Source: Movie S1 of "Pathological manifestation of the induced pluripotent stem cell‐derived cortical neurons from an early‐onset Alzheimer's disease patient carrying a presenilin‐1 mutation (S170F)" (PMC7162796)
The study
The authors made induced pluripotent stem cells (iPSCs) from blood cells of an early-onset Alzheimer's disease patient carrying the presenilin-1 mutation S170F, differentiated them into cortical neurons, and compared these with neurons from the iPSC line of a cognitively normal man.

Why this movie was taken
It is the control half of a control/patient pair used to study mitochondrial transport in axons. Live neurons, differentiated for 10 weeks, were incubated with Mito-tracker red for 15 min and then imaged at 37 °C in 5% CO2. Red is the mitochondrial dye; there is no other marker, so cell outlines are not shown. Single panel. The methods state one image every 2 s for up to 3.5 min; this file has only 6 frames, and the printed clock runs from 00:00 s to 00:12 s. Scale bar 50 µm.

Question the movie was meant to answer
Do the mitochondria in control neurons change position over time, and if so, which ones, in which direction and how far?

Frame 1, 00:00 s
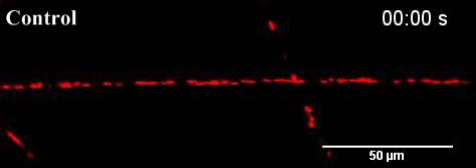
The mitochondria of human cortical neurons are strung along thin processes, where they supply ATP and buffer calcium far from the cell body. In axons generally, kinesin-1, coupled through Miro and TRAK/Milton, carries them outward on microtubules and dynein carries them back, while anchors such as syntaphilin hold many in place. Moving ones typically travel at a few tenths of a micrometre to about 1 µm/s, so a run of several micrometres could fit within this 12 s clip. Presenilin-1 mutations have been linked elsewhere to impaired transport, partly through GSK3β acting on kinesin; this control sets the baseline.

One long, straight neurite, probably an axon, runs for about 180 µm, with mitochondria along nearly its whole length. Some are short, isolated organelles of 2–3 µm, others lie in stretches of 15–20 µm that may be elongated mitochondria or several end to end. Gaps of several micrometres separate them, giving movers room to be seen. A sparser process appears to cross it, and another lies off to one side. Their dye retention suggests the mitochondria were polarised when loaded. A single frame cannot show which are moving, and with no cell body visible, outward and inward cannot be assigned.

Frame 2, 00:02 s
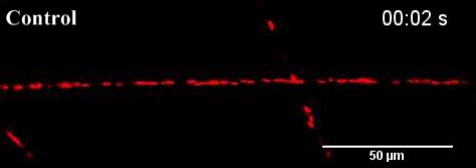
Most of the axon's mitochondria stay put over these 2 s, which fits organelles that are anchored or paused. Those in the long neurite and in the other processes shift together by only 0.1–0.2 µm, probably drift of the preparation or stage rather than transport.

The clearest exception is near the end of the neurite beyond the crossing process. A short, isolated mitochondrion lay about 2–2.5 µm from a longer stretch. Its bright body now sits about 1.5–2 µm further from the crossing and the gap has filled, while the long stretch holds its position. The mitochondrion probably slid or extended into the gap, at up to about 1 µm/s, within motor-driven range, but kinesin and dynein cannot be told apart here. End-to-end contact, overlap, fusion or a change of focus would look similar, and a single step cannot establish a sustained run.

The short mitochondrion nearest the crossing on that side shifts the opposite way, about 0.7 µm toward the crossing, while its close neighbour stays. At the neurite's other end, the faint link between two mitochondria is lost, so they probably were only touching, although focus could also explain it.

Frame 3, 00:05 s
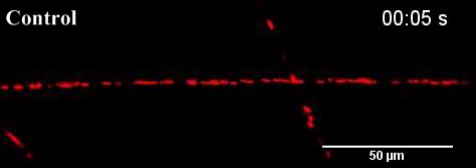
Most of this axon's mitochondria still hold their positions, as expected if they are anchored or paused. Isolated organelles move only a few tenths of a micrometre, together with those in the crossing process, so residual drift explains their shift better than motors do.

The far stretch beyond the crossing process keeps both ends in place, but it now breaks into shorter units, with dim gaps of about 1 µm or less between them. One separates a unit roughly 4 µm long, probably the short mitochondrion that had moved up against the stretch. That weakens the earlier suggestion of a directed run: brief contact, small back-and-forth motion or a focus change fits better.

On the other side of the crossing, a stretch nearly 20 µm long also divides, leaving an end unit of about 4 µm beyond a gap of 1–1.5 µm. Its free end has not moved. Fission is possible, but fusion and fission together were counted at about 0.05 events per mitochondrion per minute in fly axons, similar to rodent axons (PMC4705540), so two divisions within 3 s would be unusual. These stretches are therefore probably, at least in part, short mitochondria lying end to end. No mitochondrion has yet made a sustained run.

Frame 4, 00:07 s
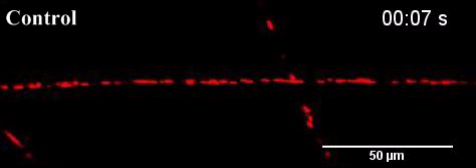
One mitochondrion now moves independently of its neighbours, and a motor is probably pulling it. In the far stretch beyond the crossing, the roughly 4 µm unit slides about 1.2 µm toward the crossing, and both of its edges and its brightest part move that way. Organelles around it shift only about 0.2 µm, the drift shared with the crossing process. Net of that, it covers about 1 µm at 0.4–0.5 µm/s, within the range of kinesin or dynein. The gap behind it widens to about 2 µm. The move undoes its earlier excursion away from the crossing, and such quick reversals are described for axonal mitochondria in a dynamic pause (PMC5084152); a tilt or focus change could contribute.

On the other side of the crossing, the 4 µm end unit edges about 0.5 µm away from the crossing net of drift, so its gap from its former neighbour becomes clearer. That supports separate mitochondria lying end to end, though fission of a continuous one is not excluded.

The rest of the axon's mitochondria remain docked or paused, and none has passed a neighbour by 7 s, but so short a window could easily miss occasional movers.

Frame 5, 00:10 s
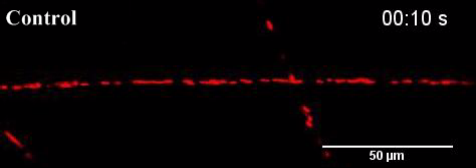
The roughly 4 µm mitochondrion beyond the crossing process keeps moving toward the crossing, so a short motor-driven run is now the best explanation. It shifts another 1.2–1.5 µm, while the short mitochondrion ahead of it and the long stretch behind move only about 0.2 µm, as drift would. The gap ahead shrinks to about 1–1.5 µm and the one behind widens to over 3 µm. Net of drift, that is again about 0.4–0.5 µm/s, within the range of kinesin or dynein. Since 5 s the unit has covered roughly 2 µm net of drift, in one direction. With axon polarity unknown, the motor cannot be named.

On the other side of the crossing, the free end of the separated end unit advances about 0.5 µm net, away from the crossing, while its other end holds, so the organelle is being stretched or tilting.

Most other mitochondria stay docked or paused. In two other groups on that side, narrow gaps fill in with dim signal; contact, stretching or focus could explain that without fusion.

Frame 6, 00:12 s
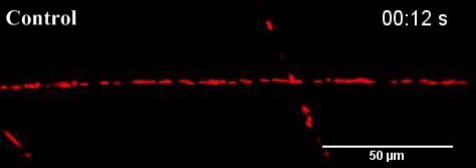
The mitochondrion that slid toward the crossing process has now stopped, as if its motors stalled, let go or met a docked neighbour. Over these 2 s the roughly 4 µm unit keeps its place to within drift, still separated from the short mitochondrion ahead. Its run since 5 s was therefore about 2 µm long and lasted about 5 s; motor-driven cargo often moves in such bursts.

On the other side of the crossing, the separated end unit makes its largest change. Its free end advances about 1 µm away from the crossing, net of drift, while its other end holds, so it lengthens from about 4 to 5 µm. One end is probably being pulled while the other is tethered, though a tilt into focus would look similar. The short mitochondrion nearest the crossing, on the far side, also lies about 1 µm closer to the crossing than at the start, beyond drift.

The outermost, dimmer mitochondrion brightens and its gap from its neighbour partly fills, but its brightness has varied, so refocusing could explain this and no movement can be measured.

Before the crossing, a 15 µm stretch divides again at a narrow gap. Gaps that open and close within seconds fit abutting mitochondria shifting or tilting better than repeated fission and fusion.

Over 12 s most of this axon's mitochondria stayed docked or paused, too short a sample to estimate the control's motile fraction.

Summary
Human cortical neurons keep mitochondria spread along their processes to supply ATP and buffer calcium. In axons generally, kinesin and dynein move them on microtubules while anchors hold many in place. Here one long neurite, probably an axon, kept most of its mitochondria docked or paused from 0 to 12 s. Most shifts, about 0.9 µm in total, were shared with other processes and are best explained by drift.

Local changes were small. Beyond the crossing process, a short mitochondrion moved or extended away from the crossing by 2 s and filled a gap. As a roughly 4 µm unit it then reversed, moving toward the crossing from 5 to 10 s, and had stopped by 12 s. Before the crossing, a long stretch had divided by 5 s; its end unit edged away from the crossing from 7 s and lengthened through 12 s. Repeated opening and closing of gaps suggests mitochondria lying end to end, though fusion, fission and focus changes remain possible.

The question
Partly. A few mitochondria change position, but most do not beyond drift. The unit beyond the crossing first shifts about 1.5–2 µm away from it (0 to 2 s), then runs about 2 µm net of drift toward it between 5 and 10 s, at roughly 0.4–0.5 µm/s, and pauses. It ends about 1 µm closer to the crossing than it began. Between 5 and 12 s, the end unit before the crossing advances its free edge about 2 µm net, away from the crossing, by sliding and stretching. The short mitochondrion nearest the crossing on the far side moves about 1 µm net toward it, mostly in the first 5 s. These net displacements all go the same way along the neurite. Without a cell body, outward and inward cannot be assigned, and six frames cannot give a motile fraction.

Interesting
1. The end unit before the crossing first slides by about 0.5 µm, then its free edge advances while its trailing edge holds, and it lengthens from about 4 to 5 µm. One end may be pulled while the other is tethered, or the organelle may be tilting into focus; its separation from its former neighbour may have been a division. Confidence is low to moderate. Faster imaging with matrix photoactivatable GFP and labelled Drp1 would separate pulling, sliding and fission.

2. Three net displacements share a direction, which could reflect one dominant motor on uniformly oriented microtubules. With three organelles, one of which first went the other way, and drift running the same way, confidence is low. That reversal may instead reflect opposing motors on one mitochondrion. EB3 comets would give polarity; longer tracking with drift correction and acute dynein or kinesin inhibition would identify the motor.

3. A bright mitochondrion at the crossing projects sideways and shifts only with drift throughout. It may be docked at a contact or branch, or simply belong to the crossing process. That it stays put is fairly certain; its docking there is a guess. Sparse membrane labelling with synapsin and syntaphilin staining could decide.

